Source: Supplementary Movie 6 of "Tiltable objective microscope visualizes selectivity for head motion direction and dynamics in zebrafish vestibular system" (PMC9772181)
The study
The authors built a microscope whose objective lens and specimen tilt or shake together, and use it to image calcium activity in utricular hair cells and vestibular ganglion neurons of living, immobilised 5-day-old zebrafish larvae during head motion.

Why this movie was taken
It shows neurons in the rostral division of the vestibular ganglion, imaged from the ventral side, during vibration. Fish are Tg(myo6b:jGCaMP7f; myo6b:tdTomato): green calcium sensor plus red reference protein. Grey level is the change in green-to-red ratio, ΔR/R0 (black 0%, white 100%); the ratio reduces motion artefacts. Each image is a maximum intensity projection of six optical slices 5 µm apart, recorded one after another, single trial. Two clips run in sequence at ×4 speed: roll axis (lateral/medial), then pitch axis (nose/tail). The top trace shows stage angle over about 30 s; vibration (2°, 2.2 Hz) runs from about 5 to 23 s. Dashed line: ganglion contour. Yellow arrowhead and arrow: individual neurons chosen by the authors. No scale bar.

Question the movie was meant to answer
Does the calcium signal of ganglion neurons change during vibration in each axis, and if so, in which cells?

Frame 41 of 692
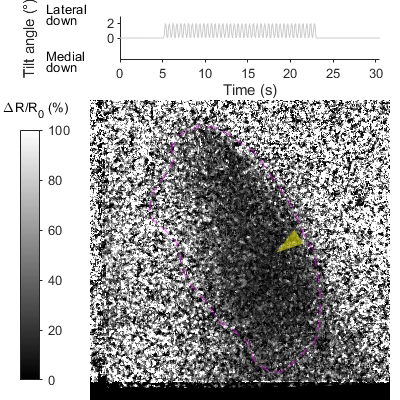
The cells inside the dashed contour are vestibular ganglion neurons, bipolar afferents that carry head-motion signals from the inner ear to the hindbrain for gaze and posture reflexes. In larval zebrafish, the rostral part of this ganglion largely serves the utricle. There, head tilt or acceleration shifts the otolith relative to the epithelium and bends hair bundles. Hair cells polarised the right way depolarise and release glutamate, and the afferents fire. Spiking lets calcium in through voltage-gated channels, which GCaMP7f reports against tdTomato. At 5 days the semicircular canals are thought to be too small to sense motion (PMC10151581), so the utricle is the likely main source of drive. The test is which neurons respond to a 2°, 2.2 Hz vibration, first in roll. Because the sensor is slow, repeated bursts would probably sum into a sustained rise rather than follow each cycle.

The ganglion now appears to be at rest, at about 0 s on the trace and some 5 s before vibration begins. Most of the ganglion sits at low ΔR/R0, and no cell-sized signal stands out, including at the arrowhead's neuron. That means calcium is near its reference level, not that firing is absent, since afferents can fire spontaneously. The bright speckle outside and along one flank is ratio noise where label is sparse, not activity.

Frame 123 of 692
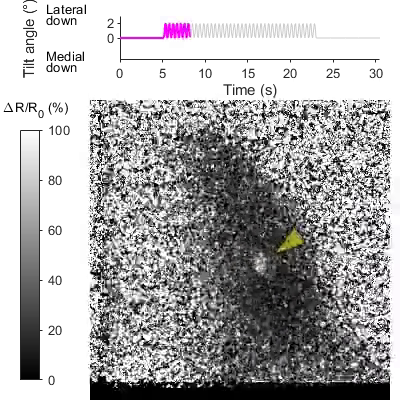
One neuron at the arrowhead has responded to roll vibration and is holding raised calcium while its neighbours stay near baseline. Its soma is still dark at 5.5 s, just after onset, reaches half its rise at about 6.3 s, and averages about 57% ΔR/R0 by 7–8 s, against 18% at rest. Probably, hair cells presynaptic to this afferent are driven on each cycle, and repeated spike bursts add calcium faster than the cell clears it and the sensor relaxes. That fits a sustained rise but cannot show whether spikes lock to each cycle.

Such sparse responses suggest that only some afferents are tuned to this stimulus. In other vestibular work, afferents contacting the striola, the utricle's central strip, favour fast changes. This cell might do so, but the vibration also carries a mean 1° lateral-down tilt, so a tilt response is possible. Shared motion would not single out one soma.

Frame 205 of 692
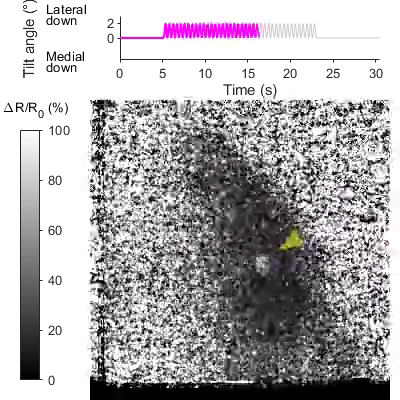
The same afferent keeps its calcium raised through about 24 cycles of roll vibration, so its drive is being renewed rather than fading after a reaction to onset. GCaMP7f signals in other neurons usually fall within a second or so once spiking stops, so a soma still bright at 16.3 s probably means continued firing. Its signal looks strongest around 11–12 s and somewhat weaker afterwards. That could be mild adaptation at the hair-cell synapse or in the afferent, but the dip is close to the frame-to-frame noise.

No second neuron clearly joins in, so longer stimulation is not visibly recruiting neighbours. This favours a stable difference between cells, such as which hair cells each contacts or how easily it fires. Quiet neighbours may still fire weakly, and reduced firing would be hidden because the scale stops at 0%. The sustained signal still cannot separate vibration drive from a tonic response to the mean tilt.

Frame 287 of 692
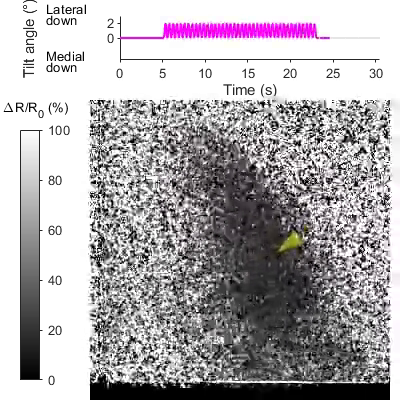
The afferent at the arrowhead keeps responding until the vibration stops, then returns to baseline. Its soma is still bright at about 22 s, after some 37 cycles, falls to half within about half a second of the stop at 23 s, and by 24.6 s cannot be told from its neighbours. When the head stops moving, hair-cell drive probably drops back to its resting level, the evoked bursts end, and the neuron clears its calcium as GCaMP7f releases it. A fall within about 1.5 s means that calcium and sensor are not lingering for many seconds, which strengthens the view that continued firing sustained the plateau.

The plateau sagged slightly on the way. The rise above rest averaged about 45 percentage points at 8–12 s and about 39 over the last 6 s, with no further clear decline after 13 s. That could be mild adaptation at the hair-cell synapse or in the afferent, but an imaging drift of this size cannot be excluded. No neighbour clearly lights up at offset, so there is no sign here of cells excited by stopping. The mean lateral-down tilt ended together with the vibration, so this offset cannot separate the two drives either.

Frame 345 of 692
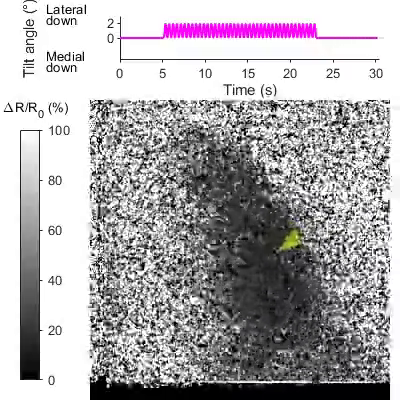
The ganglion stays quiet for the rest of the roll recording, from 24.6 s to about 30.2 s with the stage still. The responding afferent remains level with its neighbours, with no second rise, so this movie shows neither a calcium rebound nor afterdischarge once its drive ends. Probably, hair-cell release is back at its resting rate, and any spontaneous spikes are too sparse or too steady to lift ΔR/R0 visibly. A post-stimulus pause in firing could be missed, because the maximum projection favours the brightest slice and hides decreases.

No other neuron lights up late, so the roll trial ends with one clear responder, quiet before and after the vibration. That makes slow drift or bleaching a poor explanation for its signal. The pitch trial can now test direction: if this afferent contacts hair cells polarised mainly along the lateral–medial axis, it should respond less to nose–tail motion, while other afferents may be recruited.

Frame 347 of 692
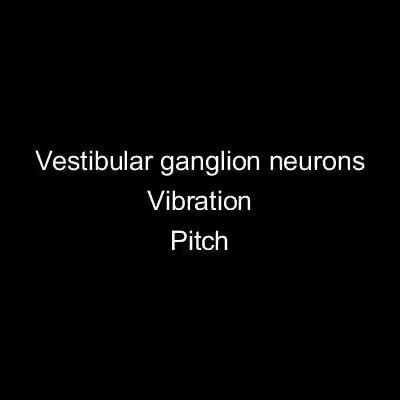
The ganglion is not imaged here: a title card separates the roll recording from the pitch recording, so no change in the neurons can be read across this break. The roll trial ended with the responding afferent at baseline. Pitch is a separate trial, probably with its own R0, so its 0% need not mean the same absolute calcium level.

What changes next is the direction of force on the otolith. A 2° tilt shifts the component of gravity along the utricular plane by roughly 0.035 g, now along the nose–tail axis instead of side to side. In other work, utricular hair cells point in a range of directions, and an afferent contacting similarly oriented cells inherits their preference. Pitch may therefore drive a different subset. If the same soma responds again, its inputs may point obliquely or span several directions.

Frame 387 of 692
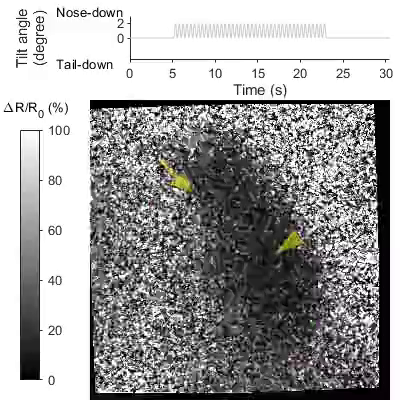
The ganglion is at rest at the start of the pitch trial, about 0 s on the trace, with the stage level and no vibration yet. Within the labelled cell mass ΔR/R0 is low and fairly even, and no soma stands out, neither the arrowhead's, presumably the roll responder, nor the one at the arrow on the opposite flank. Any later rise can therefore be judged against a quiet start. The resting grey sits slightly above 0%, probably because the maximum projection keeps the highest noise value among six slices, so it need not mean tonic activity.

The coming stimulus swings between level and 2° nose-down, so it carries a mean 1° nose-down tilt as well as vibration. As in roll, a sustained response could reflect either. The two marked neurons now offer a direct comparison: a rise only at the arrow would suggest that the two afferents collect from hair cells with different preferred directions.

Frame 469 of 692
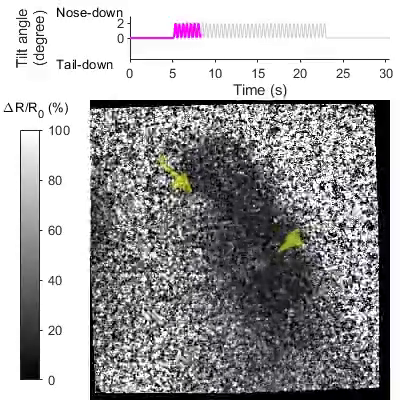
The roll-responsive afferent also responds to pitch vibration, more weakly. The arrowhead marks a soma in the same place as in roll. It holds about 16% ΔR/R0 until onset, climbs to about 20% at 6–7 s and 29% at 7–8.3 s, while its surround reaches only 19%. Single images barely show this against the noise, but the rise is centred on one soma and builds over about two seconds, as spike-driven calcium should, whereas a motion error would start with the first cycle. Nose–tail shear of the otolith therefore probably reaches this cell's hair cells too. In roll the same soma had reached about 57% by now, so lateral–medial motion seems the stronger drive, with the caution that each trial probably has its own R0.

The neuron at the arrow, near the noisy margin, is starting to rise as well, from about 28% before onset to 38% at 7–8.3 s, against 32% around it. No matching rise appeared there in roll. This would fit an afferent whose hair cells are polarised mainly along the nose–tail axis. As before, the vibration and its mean 1° nose-down tilt came on together.

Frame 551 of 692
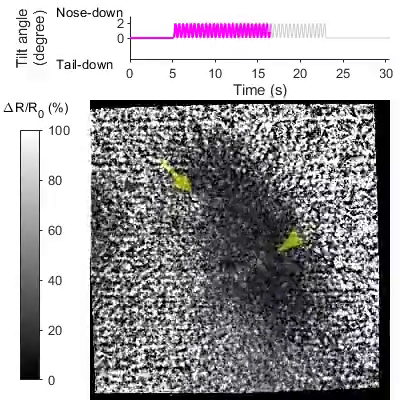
Two afferents now hold raised calcium through about 25 cycles of pitch. The arrowhead's soma averages about 30% ΔR/R0 from 8.3 to 16.5 s, against 16% before onset, and the arrow's soma about 38–40%, against 28%. Their surrounds rise only about 3–4 percentage points. As in roll, a plateau this long probably means continued firing, since the sensor would otherwise relax. The arrowhead's cell thus answers both axes, though its rise is about a third of that in roll. The arrow's cell gave no local rise over the same period of roll, so it looks selective for pitch. In an anatomical map of this ganglion, each afferent pools hair cells from one side of the line where polarity reverses, and their preferred directions vary smoothly (PMC9420129). A cell with obliquely polarised inputs could respond to both axes, and one with nose–tail inputs mainly to pitch.

The end of the ganglion beyond the arrowhead, away from the arrow, brightens more slowly and diffusely, levelling off around 12–13 s. Hair cells carry the sensor too, so this may be out-of-focus hair-cell signal, or calcium in many neurites. It does not resolve into somata.

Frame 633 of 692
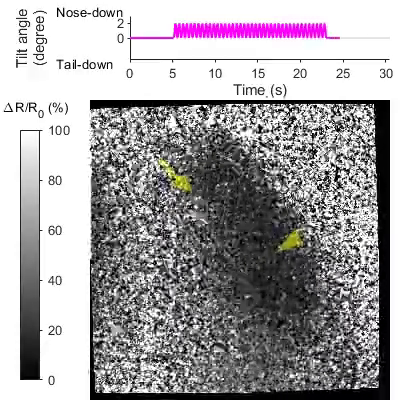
Both pitch-responsive afferents keep raised calcium until the motion stops, then begin to recover. From 16.5 s to the stop at 23 s, about 39 cycles in all, the arrowhead's soma stays at about 28–30% ΔR/R0 and the arrow's at about 40%. By 24.5 s they have fallen to about 20% and 32%, against 16% and 28% before vibration. A fall tied to the stop, as in roll, supports evoked firing as the source of the plateaus and argues against slow drift. Neither plateau sags clearly, so hair-cell drive probably persists through the whole pitch vibration.

The diffuse brightening at the ganglion's far end has barely fallen by 24.5 s. Its slower recovery sets it apart from the two somata and suggests a different source, possibly hair cells, which keep raised calcium longer in this study's hair-cell recordings. No other soma clearly lights up at offset. The nose-down mean tilt ended with the vibration, so it remains possible that tilt rather than oscillation sustained either response.

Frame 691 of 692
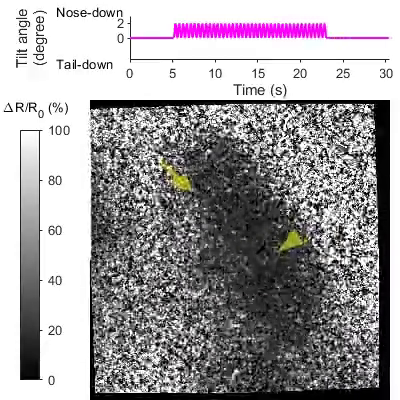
The ganglion settles back to rest after pitch. The arrowhead's soma reaches its pre-vibration level by about 25.5 s and the arrow's comes close to its own by about 25 s, while the diffuse signal at the far end takes until about 28–30 s. Neither marked neuron shows a rebound before the recording ends at about 30.3 s.

Across both trials, one afferent held raised calcium in roll and, at about a third of the size, in pitch, while the arrow's neuron did so only in pitch. The simplest reading is that the two collect from hair cells with different preferred directions, oblique or mixed for the first and nearer the nose–tail axis for the second, so the brain could read head direction from the pattern across afferents. In other larval work, afferent somata toward the rostral end of this ganglion are inferred to prefer nose-down tilt (PMC9420129). The arrow's neuron would fit that map if its end of the ganglion is the rostral one. Repeated trials in both orders, plus static 1° tilts, would separate tuning from variability and vibration from tilt.

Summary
Vestibular ganglion neurons relay head motion from the inner ear to the hindbrain. When the head tilts or accelerates, the utricular otolith shifts and bends hair bundles. Suitably polarised hair cells then release glutamate, and afferent spiking lets in calcium, which GCaMP7f reports.

Before roll vibration the ganglion was quiet. After onset at about 5 s, one afferent, at the arrowhead, rose from about 18% to 60% ΔR/R0, half-way by 6.3 s. It stayed raised with a slight early sag, fell to half within about half a second of the stop at 23 s, and matched its neighbours by 24.6 s. Repeated spike bursts probably sustained this plateau. No neighbour clearly joined in, and no rebound followed.

In the separate pitch trial, the arrowhead's neuron, presumably the same cell, rose again but less, from about 16% to 29%. The arrow's neuron rose from about 28% to 39%, with no such rise in roll. Both held through the vibration and recovered within about 2–3 s. A slower, diffuse rise also appeared at the end of the ganglion away from the arrow. The two afferents probably pool hair cells with different preferred directions.

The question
Yes, for both axes, in very few cells. In roll, calcium rose in one afferent, at the arrowhead, and stayed up during vibration (frames 123 and 205), returning to baseline afterwards (287, 345). In pitch, the same neuron rose to about a third of its roll response, and the arrow's neuron rose only in this axis (469, 551), both recovering after the stop (633, 691). The pitch responses are hard to see in single images, but averaged over the vibration each is a soma-sized focus that starts and ends with the stimulus. With a single trial per axis, the difference suggests direction selectivity but does not prove it. Each vibration also carried a mean 1° tilt, so the movie cannot separate a vibration response from a tilt response.

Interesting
1. One afferent answered both axes, while another answered pitch only. The first may have obliquely polarised or mixed inputs, the second inputs near the nose–tail axis. Confidence is moderate for the responses and low for the wiring. Vibration in many directions, with the contacted hair cells traced, would test this.

2. The roll plateau sagged by only about an eighth over nearly 40 cycles, and the pitch plateaus did not clearly sag. The hair-cell synapse may sustain release with little adaptation. Confidence is moderate, since sensor saturation or drift could hide or mimic a decline. Electrical recording during longer vibration would test this.

3. The diffuse pitch signal took about 7 s to build and about 5 s or more to fade, slower than either soma. It may be out-of-focus hair-cell calcium, which rises similarly slowly in this study's hair-cell recordings, so afferent firing may start before hair-cell calcium has fully built up. Confidence is low. Imaging with the sensor restricted to neurons would show whether the slow signal disappears.

